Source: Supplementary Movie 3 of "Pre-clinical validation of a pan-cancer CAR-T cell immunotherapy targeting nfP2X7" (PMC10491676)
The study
The authors build human T cells carrying a chimeric antigen receptor (CAR) against nfP2X7, a non-functional form of the ATP-gated channel P2X7 reported on tumour cells, and test them on cancer cell lines and in mouse xenografts.

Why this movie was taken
To watch CAR-T cells and tumour cells together in a dish; a companion movie uses untransduced T cells. Human MDA-MB-231 breast cancer cells (LM2 derivative in the methods) were grown overnight; CD3+ T cells with the medium-hinge CAR (nfP2X7-M) were then added, planned at 1:1. Green: Fluo-4 AM, a calcium-sensitive dye loaded into the T cells. Red: propidium iodide, which enters cells with damaged membranes. Grey is presumably transmitted light. The methods say the tumour cells also carry GFP, so green may not be exclusive to T cells. Single panel, confocal, 40x objective, images every 10 s for at least 3 h; no clock or scale bar, and the span of this clip is not stated.

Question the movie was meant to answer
How do the T cells behave around the tumour cells, and does any cell take up propidium iodide, which one and when?

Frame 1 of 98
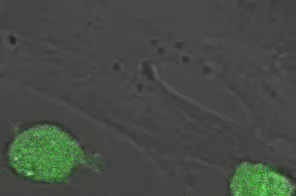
Two CAR-T cells sit beside a spread, adherent cell, almost certainly an MDA-MB-231 tumour cell, and its membrane still excludes propidium iodide. The T cells are rounded and filled with Fluo-4. The tumour cell is flat and thin, lying between two long, smooth margins, one facing the first T cell and the other on its far side. Most of the dark granules lie at or beyond that far margin, so they are more likely debris on the dish or part of a neighbour than this cell's own vesicles. It shows no obvious green signal, so despite the GFP caveat, green seems to pick out the T cells here.

In CAR-T cells generally, a receptor that binds its antigen signals through CD3-zeta and PLC-gamma, which releases calcium from the ER and then opens store-operated channels. Calcium helps drive lytic granules to the contact, where perforin and granzymes are released. Propidium iodide would report the later loss of membrane integrity by lighting up nucleic acids, mainly in the nucleus.

One T cell lies just outside the tumour cell's margin and extends a small ruffled protrusion along the substrate on the side facing it, which suggests an active, motile cortex. The other lies near or against the tumour cell's far end, but no flattened synapse can be made out. Fluo-4 is fairly even in both, and a single frame cannot say whether calcium is resting or raised. This is the intact starting state.

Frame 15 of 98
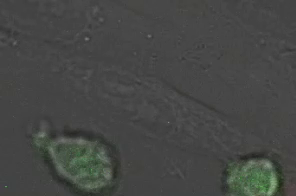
The T cell beside the tumour cell is crawling and probing without forming a stable contact. It pushes out a forked protrusion and elongates, withdraws it by frame 10, and by frames 13-15 its body has shifted along the tumour cell's flank, with a narrow, dye-containing process at the opposite pole. Actin-driven extension and myosin contraction probably power this. The new process could be a trailing uropod or a new front; the refractile vesicles that sat at the old rear no longer cluster there, so polarity may have reversed.

Its Fluo-4 signal falls early, but with a focus change that also alters the tumour cell's appearance, so falling calcium is unproven. The second T cell stays bright longer, with brief dips, then dims to about half by frame 15, perhaps from declining calcium or bleaching.

The tumour cell in view remains spread and excludes propidium iodide. From frame 4, a faint propidium iodide signal of varying strength appears beside the second T cell, from something mostly outside the field whose identity cannot be told.

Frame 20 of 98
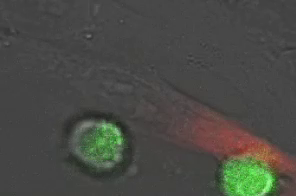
The tumour cell's membrane has been breached: propidium iodide enters abruptly between frames 17 and 18 and by frame 20 has strengthened and spread inside the cell's margins. The signal peaks beside the second CAR-T cell and falls off both toward the cell body and along the tail, so the entry site is probably near that contact, although a thinner tail would also look dimmer. The dye is probably binding cytoplasmic RNA.

That T cell's Fluo-4 rises by about two-thirds at frame 16, before any dye is seen in the target, and nearly doubles again by frame 18 as the dye enters, which argues against bleaching as the cause of its earlier dimming. Rising calcium with local permeabilization fits CAR-triggered perforin release, though perforin is not imaged. Green overlap at the contact could be overlying T-cell membrane or the tumour cell's own signal.

The first T cell moves about half its own length to the tumour cell's flank at frame 16, its old process trailing like a uropod, then retracts it and rounds up there, Fluo-4 brighter on the tumour-facing side. The earlier propidium iodide signal stays a separate, fainter patch beyond the second T cell, with a dimmer gap between it and the stained tail. It therefore probably belongs to other material, although a connection outside the field is possible.

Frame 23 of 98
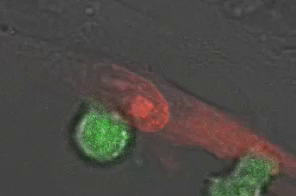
Propidium iodide has now reached the tumour cell's nucleus, confirming lasting loss of membrane integrity. Dye appears in the nucleus by frame 21, strongest at the end facing the second CAR-T cell, and by frame 23 it is brighter and extends toward the far end. This order supports entry near the second T cell's contact rather than beside the first T cell. A small, faintly stained patch also appears at frame 21 just outside the cell's main body, between the two T cells, and blurs by frame 23. The tumour cell's margin ran there at frame 1, so it is probably a thin lamella, or leaked material. In the nucleus, the bright round body is probably an RNA-rich nucleolus, and the speckled rim peripheral chromatin. The nucleus remains a smooth oval with no visible fragmentation, so lysis seems to precede any apoptotic breakdown.

The second T cell stays against its target but elongates, narrows at a waist and loses about two-thirds of its Fluo-4 signal from frame 20 to 23. Calcium is probably falling after its peak, though shape and focus changes may contribute; the first T cell brightens meanwhile, which argues against bleaching. The first T cell's Fluo-4 evens out, and by frame 23 it extends a faint process toward the tumour cell beside the nucleus. Both T cells still exclude propidium iodide.

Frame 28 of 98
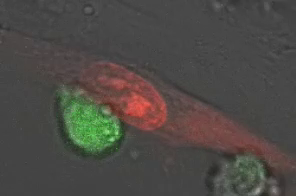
Propidium iodide is now spreading through the whole tumour cell. From frame 26 it fills the nucleus more evenly, brightens a second, elongated body (probably another nucleolus), and reaches the cytoplasm beyond the nucleus by frames 27-28. Cytoplasmic signal near the second CAR-T cell weakens meanwhile, perhaps as dye redistributes to nuclear binding sites or RNA leaks out, though focus may contribute. The nucleus stays oval and unfragmented.

The second T cell loses most of its Fluo-4 signal and rounds up, still beside its target. The first T cell brightens over the same frames, so bleaching is unlikely; calcium is probably falling, but dye loss or focus cannot be excluded. It still excludes propidium iodide.

The first T cell repolarizes into a teardrop, its leading process sliding along the tumour cell's flank past the nucleus. Its modest Fluo-4 rise could reflect receptor signalling or shape change. Frames 23-25 are virtually identical, probably repeats, so the jump at 26 need not be sudden.

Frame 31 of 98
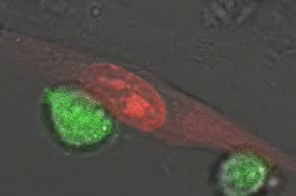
The second CAR-T cell is still intact and loaded with dye: its Fluo-4 signal, nearly lost through frame 30, returns strongly at frame 31 while propidium iodide stays out. This makes permanent dye loss an unlikely reason for its earlier dimming. A second calcium rise is plausible, since calcium often oscillates in activated T cells. However, its outline and the surrounding debris change in the same step, so refocusing could contribute, and frames 29-30 look like repeats, so the rise need not be sudden. It remains beside its target.

The first T cell keeps crawling along the tumour cell's flank, away from the second. Its leading process advances and by frame 31 fills with Fluo-4, while the rear draws in, leaving faint threads that are probably retraction fibres. Its body lies along the flank beside the nucleus, but a synapse cannot be confirmed.

In the tumour cell, propidium iodide fills the far end of the nucleus more evenly. The nucleus stays smooth and unfragmented, so the cell is permeabilized but not yet visibly breaking down.

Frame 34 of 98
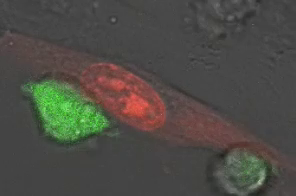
The first CAR-T cell is stretching along the dead target's flank, and its Fluo-4 signal climbs to about frame 33 and stays high. It changes from a teardrop to an angular, apparently flatter shape. A small dye-poor tip, probably an actin-rich lamellipodium, pushes out ahead, while the rear tapers to a thin, faintly dye-containing thread, probably a retraction fibre or uropod remnant. Rising calcium is plausible, but flattening into the focal plane could also brighten it. CAR engagement is one possible source; T cells also signal spontaneously without antigen, although in other work those rises accompany slowing or pausing (PMC5747518), and this cell keeps moving. Its forward creep suggests that it has not locked into a stationary synapse.

The second T cell loses Fluo-4 signal again, stepwise from frame 31 to 34, while remaining round, beside its target and free of propidium iodide. This brief recovery fits a calcium oscillation, though focus may contribute; the first cell's opposite change argues against bleaching.

The tumour cell's nuclear propidium iodide barely changes, suggesting that staining is nearing a plateau, and its nucleus remains oval and unfragmented.

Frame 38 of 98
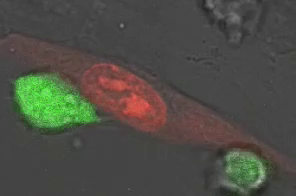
The first CAR-T cell keeps migrating along the dead target's flank, away from the second T cell, rather than parking on it. Its dye-poor tip of frame 34 gives way to a dye-filled pointed front by frame 36, then to a broad, blunt front by frame 38, supporting the earlier reading of a lamellipodium that the cell body flows into. The rear narrows to a point trailing thin retraction fibres beside the nucleus, and refractile vesicles, of unknown identity, lie in the rear half, as is common in crawling T cells.

Its Fluo-4 signal rises further, in steps at frames 36 and 38. The second T cell, still round and beside its target, also partly recovers, at frame 38. Renewed calcium rises are plausible in both, but their shared timing at that frame leaves room for a focus effect. Neither takes up propidium iodide.

A third, refractile, lobed cell reaches into view on the tumour cell's other side and extends a blunt protrusion toward it by frame 38. It carries neither Fluo-4 nor propidium iodide, so it may be an unloaded T cell or another tumour cell; it does not touch the target.

The tumour cell's nuclear propidium iodide stays near plateau. Its nucleus is intact and the cell is still spread, so permeabilization has not led to visible collapse or fragmentation.

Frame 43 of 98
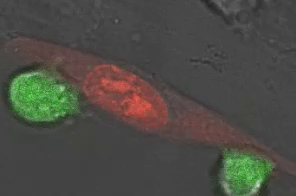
The first CAR-T cell stops stretching and rounds up near the dead target, probably as cortical actomyosin contracts and its broad front loses grip on the substrate. Its pointed rear draws in over frames 40-43, leaving a short retraction fibre, while refractile vesicles stay in the rear half, so it has probably paused rather than reversed polarity. From frame 41, faint Fluo-4 signal overlies the tumour cell's nearby margin, perhaps a thin process probing it. The T cell's main signal dips at frame 40 and drops clearly at frame 43, consistent with falling calcium, although rounding and refocusing could contribute.

The second T cell does the opposite: its Fluo-4 signal climbs from frame 41 to 43 as it spreads against the tumour cell and pushes a pointed corner along its edge. Renewed calcium signalling with tighter contact is plausible, and the opposite trends make bleaching an unlikely common cause.

Neither T cell takes up propidium iodide. The tumour nucleus remains stained, oval and unfragmented, so these T cells keep changing shape and probing a target that is already permeabilized. The third, unlabelled cell reaches farthest in at frame 40 and then draws back, about a T-cell diameter short of the tumour cell, so it takes no visible part in the contact.

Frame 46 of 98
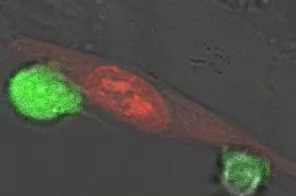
The first CAR-T cell probably undergoes a strong new calcium rise as it presses toward the dead target. After no change at frame 44 (probably a repeat), its Fluo-4 signal climbs at frame 45 and surges throughout the cell by frame 46. Its tumour-facing side bulges toward the margin, where a broader, faint dye-containing fringe now overlies the target. This supports the earlier reading of a probing process and makes renewed CAR engagement plausible, although no flattened synapse is resolved. The rear narrows again to a point beside the nucleus, trailing a thin retraction fibre, so the cell keeps its polarity.

The second T cell's body rounds while its pointed corner blunts and thin corners stay spread on the target, and it loses about a third of its Fluo-4 signal, as though calcium and spreading decline together. The opposite trends argue against bleaching or a global intensity change, but refocusing may contribute.

Both T cells exclude propidium iodide. The tumour nucleus stays oval and unfragmented, its slight dimming too small to interpret. The third, unlabelled cell has almost left the view by frame 46.

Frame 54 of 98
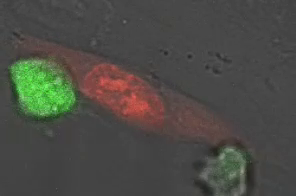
The dead tumour cell is starting to lose its spread shape. Its thin, propidium iodide-stained tail, which ran past the second CAR-T cell through frame 50, is gone at frame 51, and the stained cytoplasm now ends near that T cell. The tail probably retracted or tore as adhesions failed, though it may have left focus. Frames 48-50 look like repeats, so the loss need not be sudden. The nucleus shifts slightly but stays oval and unfragmented.

The second T cell moves toward the nucleus along with the shortened end, so it may be attached and pulled, or crawling. It rounds up by frame 51, then by frames 53-54 pushes out a ruffled, dye-poor protrusion away from the target, probably actin-driven, while its Fluo-4 signal declines.

The first T cell's Fluo-4 falls at frame 48, recovers from frame 51, peaks at frames 52-53 and dips again at frame 54, which fits repeated calcium oscillations. A process briefly reaches over the target at frame 51, then largely withdraws as the cell becomes angular and its rear point blunts. Both T cells exclude propidium iodide.

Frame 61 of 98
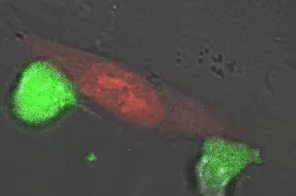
The second CAR-T cell turns its activity back toward the dead target. By frame 57 it has withdrawn the ruffled protrusion that pointed away. By frame 59 its Fluo-4 signal rises on the tumour-facing side, and by frame 61 it fills a broad front against the tumour cell's shortened end, with a small dye-poor tip, probably a lamellipodium, reaching past it. Renewed CAR signalling with repolarization is plausible, but no synapse is resolved.

The first T cell brightens earlier, from frame 56, while the second is still dim, which fits another calcium oscillation. Both brighten at frame 61, where refocusing may contribute. The first cell loses its angular front corner, rounds up, and draws its rear into a point beside the nucleus, trailing a retraction fibre, so it probably keeps its polarity without advancing.

A small particle nearby gains green signal at frame 61, perhaps a dye-containing cell fragment coming into focus.

Both T cells exclude propidium iodide. The tumour nucleus stays oval and unfragmented, its slight dimming at frame 61 possibly also focus.

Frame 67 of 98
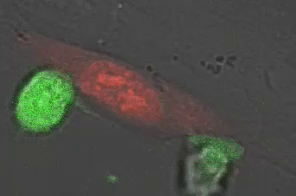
The first CAR-T cell gives up its polarized shape and its Fluo-4 signal falls, consistent with the decline of another calcium rise. Its pointed rear is drawn in at frame 63, leaving a thin retraction fibre. It is a smooth oval by frame 67, when the signal drops most sharply after a milder decline. Rounding and a focus shift could add to the drop.

The second T cell withdraws its tip and dims at frame 63, then spreads again from frame 65. By frame 67 a broad, dye-containing front lies along the dead target's shortened end, with a refractile, dye-poor body behind. This is the flattest contact so far, but Fluo-4 keeps falling as it forms, to about half its level at frame 61. Synapse-like spreading without a calcium rise is less convincing, and ordinary crawling could look the same.

The small green particle drifts, dims and reappears, so it is probably loose debris passing through focus. Neither T cell shows propidium iodide uptake. The tumour nucleus remains stained, oval and unfragmented.

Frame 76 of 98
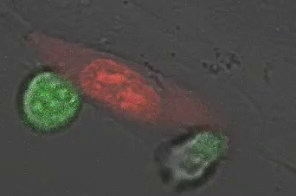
The first CAR-T cell completes another probable calcium rise and fall while settling against the dead target beside its nucleus. Its Fluo-4 signal recovers to a peak near frame 70, so the drop at frame 67 was only a dip. It then falls from frame 71 and leaves a patchy pattern by frame 76, perhaps dye held in organelles that shows once cytosolic signal declines. The cell becomes rounder, its target-facing edge bulges to the tumour margin, and its retraction fibres are gone by frame 73. Closer contact is likely, but no synapse is resolved.

The second T cell does not keep its flattened contact, which weakens the synapse-like reading. Its broad front narrows to a pointed tip by frame 73 and is withdrawn by frame 76, as its rear swings round and its signal dims. Both cells are dimmest at frame 76, so refocusing may contribute.

The tumour cell's end near the first T cell draws in slightly around frame 73, probably from further loss of adhesion. Its nucleus stays unfragmented, and neither T cell takes up propidium iodide.

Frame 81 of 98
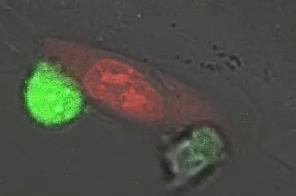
The first CAR-T cell probably fires its strongest recent calcium rise as it spreads against the dead target. Its Fluo-4 signal stays low and patchy through frame 78, jumps at frame 79 and surges throughout the cell by frame 81. This hides most of the patchiness, as expected if cytosolic signal swamps dye held in organelles. From frame 79 its rounded tumour-facing side straightens along the margin, with a corner reaching toward the target's end and a faint fringe overlying the target. Shape and calcium changing together make renewed CAR engagement plausible, but a synapse is still not resolved.

The second T cell brightens briefly at frame 77, mainly in its tumour-facing part, then fades to its dimmest by frame 81. These opposite trends argue against bleaching or a shared intensity change.

The tumour cell's end beside the first T cell draws in further, probably as adhesions fail, though that T cell could be pulling on it. Its nucleus stays unfragmented, and both T cells exclude propidium iodide.

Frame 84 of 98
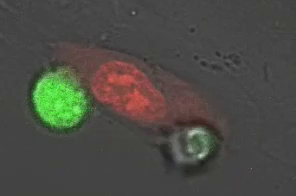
The dead tumour cell keeps shortening, and the first CAR-T cell moves with it. The target's end beside that T cell draws in across all three steps as its nucleus shifts toward the second T cell. The first T cell shifts the same way and keeps its place beside the nucleus, so it is probably attached, although crawling could do the same. This makes continued loss of adhesion more likely than the T cell dragging that end outward.

The first T cell withdraws the corner it had extended and rounds up by frame 84, leaving a faint fringe over the target. The spreading of frame 81 was therefore transient. Its Fluo-4 signal stays high, perhaps dipping slightly, so calcium is probably still raised.

The second T cell contracts from an angular shape to a compact, refractile sphere against the target by frame 83. It leaves thin processes, probably retraction fibres, and its Fluo-4 stays low. It still excludes propidium iodide, as does the first, so rounding is not lysis. The tumour nucleus remains unfragmented.

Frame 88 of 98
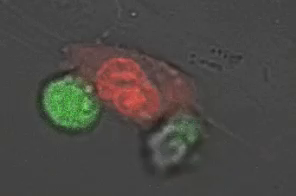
The dead tumour cell is now contracting from both ends and drawing both CAR-T cells closer together. The end beside the first T cell pulls in at frame 86. The opposite end follows, most abruptly at frame 88, leaving a thin strand that is probably a retraction fibre. Because both T cells move inward with it, attachment is now likelier than coincidental crawling.

The nucleus also shortens at frame 88, with a notch and a curved crease across it, and looks slightly brighter. This is its first clear deformation; it is probably buckling as the cell loses tension, though chromatin compaction or refocusing could contribute. It has not fragmented.

The first T cell's Fluo-4 falls at frames 86 and 88 while it stays round against the target, consistent with calcium declining from its peak. The second brightens slightly on its tumour-facing side at frame 86, then dims as it becomes irregular, its dye-poor part pointing away. Both exclude propidium iodide. Frames 85 and 87 look like repeats, so these steps need not be sudden.

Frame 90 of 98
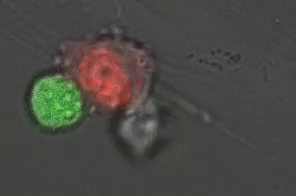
The dead tumour cell's grip on the substrate fails suddenly at the end beside the second CAR-T cell. After no change at frame 89 (probably a repeat), this end recoils toward the first T cell at frame 90, leaving a beaded strand along its former axis, probably a retraction fibre. The cell becomes compact and probably thicker, with small vesicles or membrane blebs crowding its margin. Stored tension released as adhesions fail could drive this without living motility.

The nucleus moves with the recoil and becomes smaller and more crumpled. Its crease is replaced by a round, propidium iodide-poor spot, perhaps a fold or vacuole. Collapse probably compacts it, though refocusing contributes; it has not fragmented.

The second T cell is carried along at the target's edge, strengthening the case for attachment, while the first is displaced outward. The second's Fluo-4 signal nearly vanishes; low calcium, defocus or dye loss could explain this, but it excludes propidium iodide. The first stays round and bright.

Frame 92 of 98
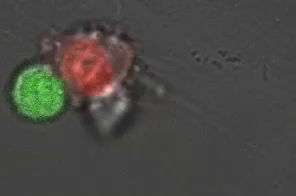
The dead tumour cell keeps collapsing, and its remains now slide across the substrate with both CAR-T cells still against them. After no change at frame 91 (probably a repeat), all three cells shift at frame 92 toward the first T cell's side, while nearby debris on the substrate stays almost in place, so this is not stage drift. The bead on the retraction fibre is drawn in toward the cell, as expected if that tether is giving way while remaining attachments pull from the other side. The first T cell is round with no leading edge, so it is more likely pushed or carried than pulling.

The nucleus becomes shorter and rounder, and its round propidium iodide-poor spot becomes an irregular patch among brighter streaks. This favours a fold over a vacuole, though refocusing contributes. It has not fragmented.

The second T cell is tucked closer to the nucleus, with Fluo-4 still nearly absent. The first stays bright and more even, suggesting calcium remains raised. Both exclude propidium iodide.

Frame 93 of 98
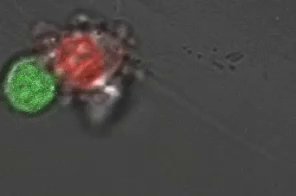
The dead tumour cell continues to collapse and slide toward the first CAR-T cell's side, carrying both T cells with it. Fixed marks on the substrate stay put, so this is not stage drift. The bead on the retraction fibre has been drawn in almost to the cell's margin but is still just separate from it, with a faint track running on along the old axis. The tether is therefore shortening or being reeled in, and has not clearly let go.

Rounded vesicles or blebs now stand out further from the tumour cell's margin, mostly on the side away from the second T cell. Excess membrane lifting off a shrinking cell body could produce them; pressure-driven blebbing is less likely in a cell this leaky. The nucleus becomes slightly smaller and more angular, and its propidium iodide-poor patch narrows to a slit, further favouring a fold. It has not fragmented.

The first T cell stays round while its Fluo-4 signal dims, perhaps as calcium falls or focus shifts. The second still lacks clear Fluo-4; the faint propidium iodide tint at its target-facing edge is probably overlying tumour material, as no stained T-cell nucleus is visible.

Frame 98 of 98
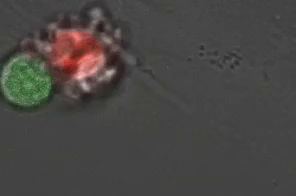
The second CAR-T cell drops out of view as the dead tumour cell finishes rounding into a compact, vesicle-studded remnant. After no change at frame 94 (probably a repeat), that T cell blurs at frame 95, is a faint ghost by frame 96 and is gone by frame 98. Blurring first suggests that it left the focal plane, by detaching or moving over the remnant; lysis cannot be excluded, but no separate propidium iodide-stained T-cell nucleus appears.

The tumour nucleus, little changed through frame 97, shows uneven lobes around a dark cleft at frame 98. Deeper folding is likeliest; early fragmentation or focus remain possible, and overlying refractile material probably lightens one lobe. The bead still sits at the margin at frame 95, and from frame 96 a longer stretch of beaded strand is visible along the cell's old axis, so the remnant probably stays tethered.

The first T cell stays round beside its target and excludes propidium iodide. Its Fluo-4 falls, most at frame 98, consistent with declining calcium, though focus may contribute. Only the tumour cell clearly lost membrane integrity.

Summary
A CAR-T cell that recognises its target normally raises calcium, steers lytic granules to the contact and releases perforin and granzymes. Here two Fluo-4-loaded T cells touch or probe one spread tumour cell, which excludes propidium iodide at frame 1. The second T cell's Fluo-4 rises by about two-thirds at frame 16 and nearly doubles again by frame 18. Propidium iodide enters the tumour cell between frames 17 and 18, strongest beside that T cell. It reaches the nucleus by frame 21 and spreads through the cell by frame 28.

The dead cell stays largely spread while both T cells keep changing shape and their Fluo-4 rises and falls, probably as calcium oscillates. A third, unlabelled cell comes into view and withdraws (about frames 26-46) without touching the target. One tumour-cell end shortens at frame 51. Contraction from both ends, nuclear creasing (frame 88) and recoil (frame 90) follow, leaving a vesicle-studded remnant by frame 98. The first T cell remains beside it; the second leaves view at frames 95-98. Only about 62 of the 98 frames are distinct images and the clip's span is unstated, so I give no minutes.

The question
The movie answers partly. It clearly shows which cell takes up propidium iodide and when: the tumour cell, from frames 17-18, in its nucleus by frame 21. Neither T cell visibly takes it up, although the second T cell's fate after frame 95 is unknown. Behaviour is also clear: the T cells crawl, probe, round up and stay beside the target after it dies (frames 31, 54, 84).

Cause is less certain. The second T cell's Fluo-4 rise just before and during nearby dye entry fits CAR-triggered killing. However, no synapse, perforin or CAR signal is seen, and a faint propidium iodide signal from frame 4, apparently separate from this cell, lies mostly outside the field. In the companion movie, an untransduced T cell sits over a spread tumour cell throughout, but that cell keeps its shape and shows only faint specks of propidium iodide near the T cell. That contrast supports the CAR's role, but it is one field against one field.

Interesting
First, both T cells' Fluo-4 keeps fluctuating long after the target is permeabilized, largely independently of each other (frames 43, 46, 81), so a shared focus or lamp change cannot explain most of it. The untransduced T cell's Fluo-4 instead falls slowly to under half, with one shallow recovery. The CAR-T cells may still be sensing antigen on a dead cell, delaying their release for another target. But human T cells also show spontaneous calcium rises without antigen (PMC5747518). I am moderately sure of the fluctuations, less of the cause. A ratiometric calcium sensor with antigen-negative targets or a CAR-signalling inhibitor would test this.

Second, the tumour cell stays spread, with an unfragmented nucleus, well after permeabilization, then collapses in steps (frames 51, 86-90). Membrane failure apparently precedes detachment, suggesting lytic rather than classical apoptotic death. In other work, perforin doses that deliver granzymes for apoptosis leave propidium iodide excluded (PMC3171411), so this heavy early staining fits lytic damage. I am confident of the order, not the pathway. Caspase and annexin V reporters with caspase inhibition could distinguish them, and adhesion and traction imaging could explain the delay.

Third, the second T cell moves with the recoiling target, so it is probably attached. Its near loss of Fluo-4 at frame 90 could mean low calcium, dye loss or defocus. Z-stacks with a calcium-independent T-cell label would separate these and show its fate.

